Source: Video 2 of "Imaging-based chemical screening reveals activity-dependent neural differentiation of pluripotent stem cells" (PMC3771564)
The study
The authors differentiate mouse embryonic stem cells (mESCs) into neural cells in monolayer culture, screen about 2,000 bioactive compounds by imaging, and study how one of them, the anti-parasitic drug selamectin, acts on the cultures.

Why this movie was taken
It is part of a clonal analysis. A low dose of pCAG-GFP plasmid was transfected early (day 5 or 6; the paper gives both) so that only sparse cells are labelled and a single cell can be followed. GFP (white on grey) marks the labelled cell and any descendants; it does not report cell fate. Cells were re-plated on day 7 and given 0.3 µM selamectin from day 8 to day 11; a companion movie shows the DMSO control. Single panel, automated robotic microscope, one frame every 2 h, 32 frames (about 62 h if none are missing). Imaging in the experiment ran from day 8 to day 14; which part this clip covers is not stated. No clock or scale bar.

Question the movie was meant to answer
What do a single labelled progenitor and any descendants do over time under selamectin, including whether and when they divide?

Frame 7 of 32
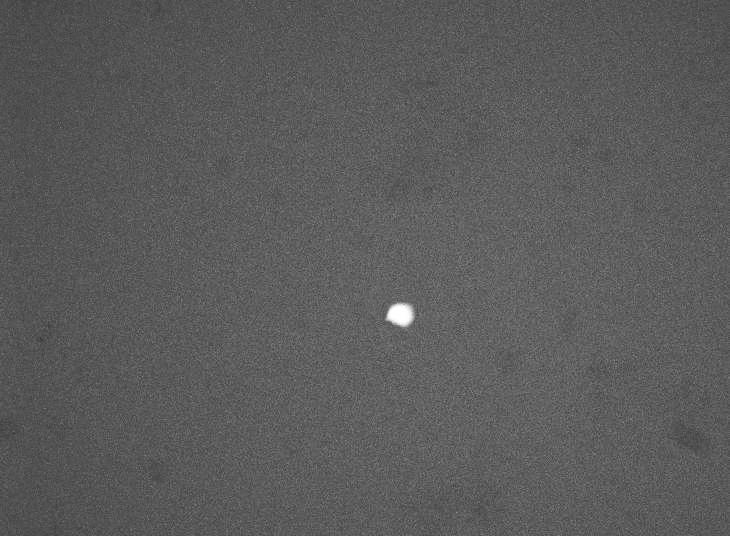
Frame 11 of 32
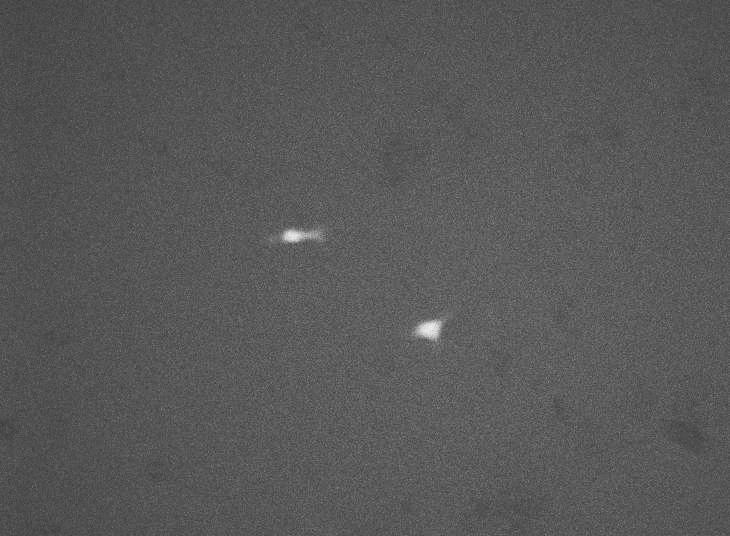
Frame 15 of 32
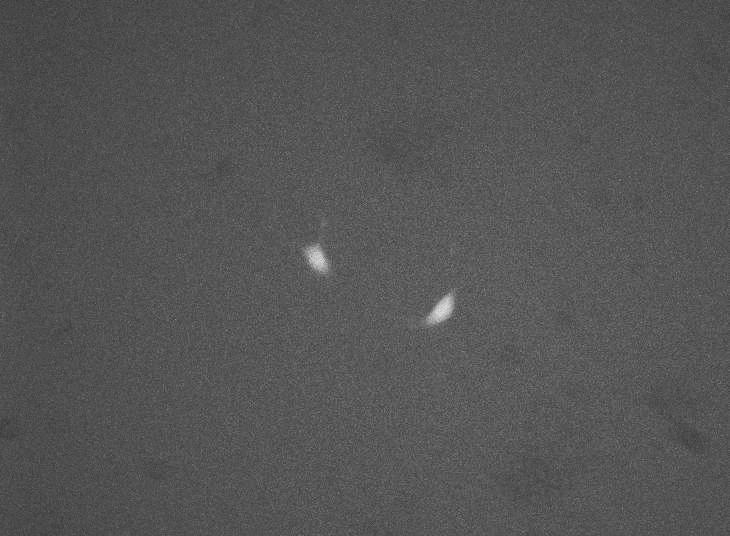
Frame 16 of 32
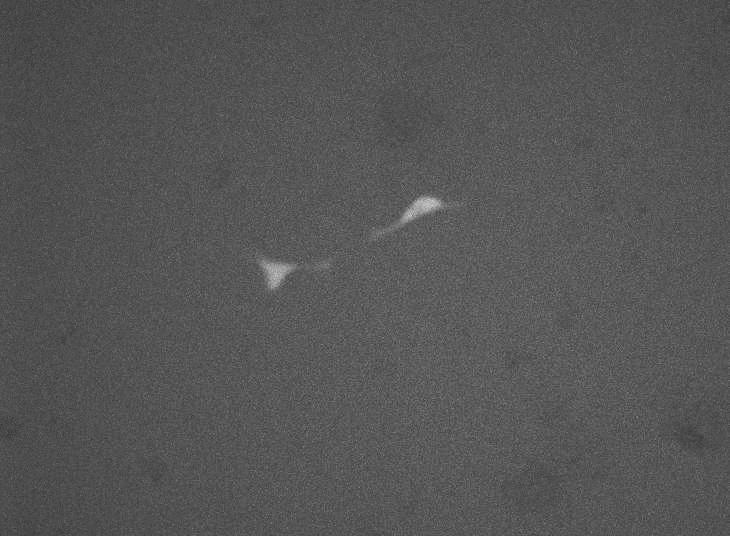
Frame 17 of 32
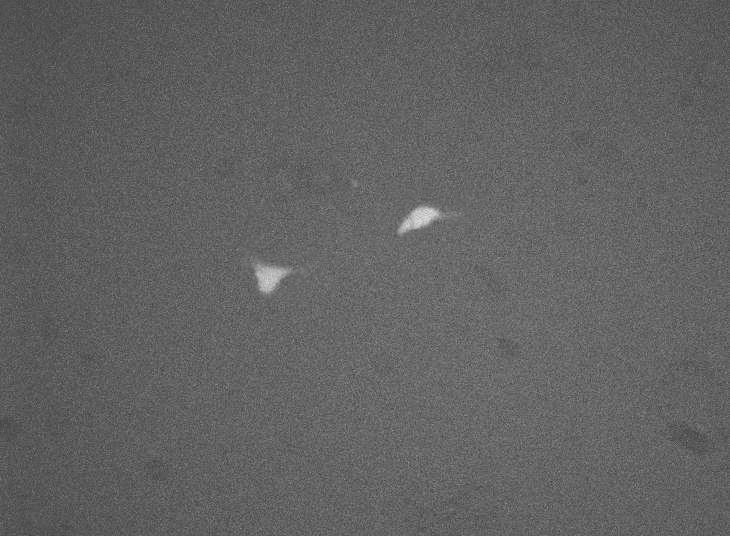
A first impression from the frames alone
The clone re-extends at frames 8, 16, 24 and 32, an eight-frame recurrence that suggests either a hidden break in the time base or a shared rhythm. Seen: compact phases (about frames 4-7, 11-15, 22-23, 27-31) each give way to broadly extended cells at frames 8, 16, 24 and 32. These transitions include two fully respread daughters (7-8), the largest single-step move of either first daughter (15-16), resolution of the lumpy cell into a chain (23-24) and a jump of every cell (31-32). Inference: if acquisition had a longer pause every eight frames, or the plate was handled then, these steps would hold more change than 2 h. The companion DMSO progenitor is also reported to divide between frames 7 and 8, as a longer gap there would make more likely. If so, cycle lengths quoted from frame number are too short, and the clip could span more than 62 h. A real 16 h contraction-extension rhythm is possible but less likely. The pattern was found after the fact, four transitions are few, and the large changes at 22-23 and 25-27 do not fit it.

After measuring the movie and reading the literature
Clip's time order is broken, no rhythm shown
The apparent eight-frame rhythm is not statistically supported in this one clone; instead, 3 of 32 frames contain image patches identical to those in another frame and up to 4 more have backgrounds that look out of time order, so frame number is not a safe clock.

What cannot be tested comes first: there are no timestamps, handling logs or raw images, and only one clone per treatment. The cause of what follows is therefore open.

The first reader saw cells re-extend at frames 8, 16, 24 and 32 and suspected a pause every eight frames or a shared rhythm. Cells do spread or move strongly at two or three of these steps, notably 7-8, when a rounded progenitor becomes two spread daughters, and 31-32, when all move. The steps are unequal: displacement ranks 22, 3, 6 and 1 of 31. Corrected for the choice of period and phase, p is 0.59 for movement and 0.08-0.12 for shape. The one DMSO clone lacks the pattern.

The background gives a separate clock. It fades, and dark unlabelled shadows drift. By this clock three of the four proposed steps are ordinary, which argues against a pause there. The breaks are elsewhere. Frames 17-19 have brightness and shadow positions like frames 1-2, while their labelled cells follow frame 16; frame 20 then resumes frame 16's background. Frame 32 resembles frames 22-23 in background, and its cells lie closest to those of frame 22 (28 px, against 119 px from 31). Brightness alone also puts frames 4-6 out of trend.

Random pixel noise should not repeat between exposures. Around and between the cells, frames 16 and 18 share it (r = 0.96 inside, 0.003 outside). Only 3 of 496 same-place frame pairs match, all among 16-18; frame 19 joins with a shift, and in 17 the two cells are shifted separately. So 3 of 32 frames are not independent exposures of the cells. No repeated noise was found in frames 4-6 or 32, although the rotated search recovered a known match at 0.93; frames 4-6 may simply be brighter.

Some results sit badly with my reading. Summed signal rises from frame 22 to 32 without explanation, frame 26 is also fairly near 32, and the borderline shape p does not exclude a weak pattern.

For biology the point is practical. The interval from frame 8 to three-cell frame 20 is 12 steps, 24 h at face value. If frames 17-19 stand in for lost time points that may be right; if they are extra, it is 18 h. The pixels cannot decide, and this one clip does not test the paper's averages from 28-31 cells. DMSO brightness in frames 3-7 is also off trend, cause unknown.

The paper states 2 h intervals and mentions stitching; the passages read report none of this. The rhythm is unsupported. The suspicion of a faulty time base was right in kind but wrong in place and form. No motive is inferred.

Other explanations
1. Longer pause every eight frames: about 3%. For: large cell changes at 7-8 and 31-32, uncorrected p 0.001-0.008. Against: ordinary background change at 3 of 4 steps; corrected p 0.08-0.59; absent in the one DMSO clone. Timestamps not available.
2. True shared 16 h rhythm: about 2%. For: roundness p = 0.077 is borderline. Against: one of 4 events is probably out of order, and 16-24 includes 3 frames without independent cells.
3. Ordinary rounding, division and migration picked out afterwards: about 85% for steps 7-8, 15-16 and 23-24. Does not explain repeated pixels.
4. Lamp, exposure or medium change causing brightness steps: about 5% for 17-19 and 32, about 40% for 4-6. Against for 17-19 and 32: shadow positions also jump and return.
5. Video compression: about 1-2% for the repeated pixels. Against: outline slanted and not aligned to an 8-pixel grid horizontally (edge counts 63-82 per position for 16-18), brightness offset, separate shifts, absent in all other same-place pairs. The vertical edge counts are uneven (50-88), so this alone is not decisive; codec not inspected.
6. Stitching or file mix-up (stitching is in Methods): about 5% as an automatic cause. Normal stitching of one time point would not repeat another time point's noise, and separate shifts of the two cells are hard to get. Untested.

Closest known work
PMC3771564 (source, opened by keyword): same movie, stated uniform 2 h; says nothing found about order breaks or repeated areas. PMC3821306 (opened by keyword): nearest method paper; detects partial manipulation and inter-frame copying in surveillance video from sensor noise and reviews frame and region duplication tests by correlation. Same principle that noise reveals copied areas; differs in material and in using sensor pattern noise rather than exposure noise. What is left as new is only the specific state of this clip, a data-quality matter and not biology. PMC8625139 and PMC5504007 (not opened): video forensics editorial; mosaic stitching. No correction to the source was found (titles and abstracts in PubMed Central only).

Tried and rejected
Whole-frame duplicates: none. First rotation search: dominated by cell edges, unusable; repeated with cells masked and a positive control: no match in 4-7. Ring search printout in a check was cut after frame 29; frames 30-32 rerun, no match. The r90 and mirror hits of a check did not hold up in the masked tests. Edge sharpness of frames 4-7: no clear sign of cut-out cells. DMSO noise hits came from the bright cell and edge and vanished in the ring test. Excess displacement without the suspect frames: ranks 18, 2, 5 of 22 at the three remaining steps. Shadow tracking is noisy in frames 25-31. DMSO shadow correlations are too weak to place frames 3-7.

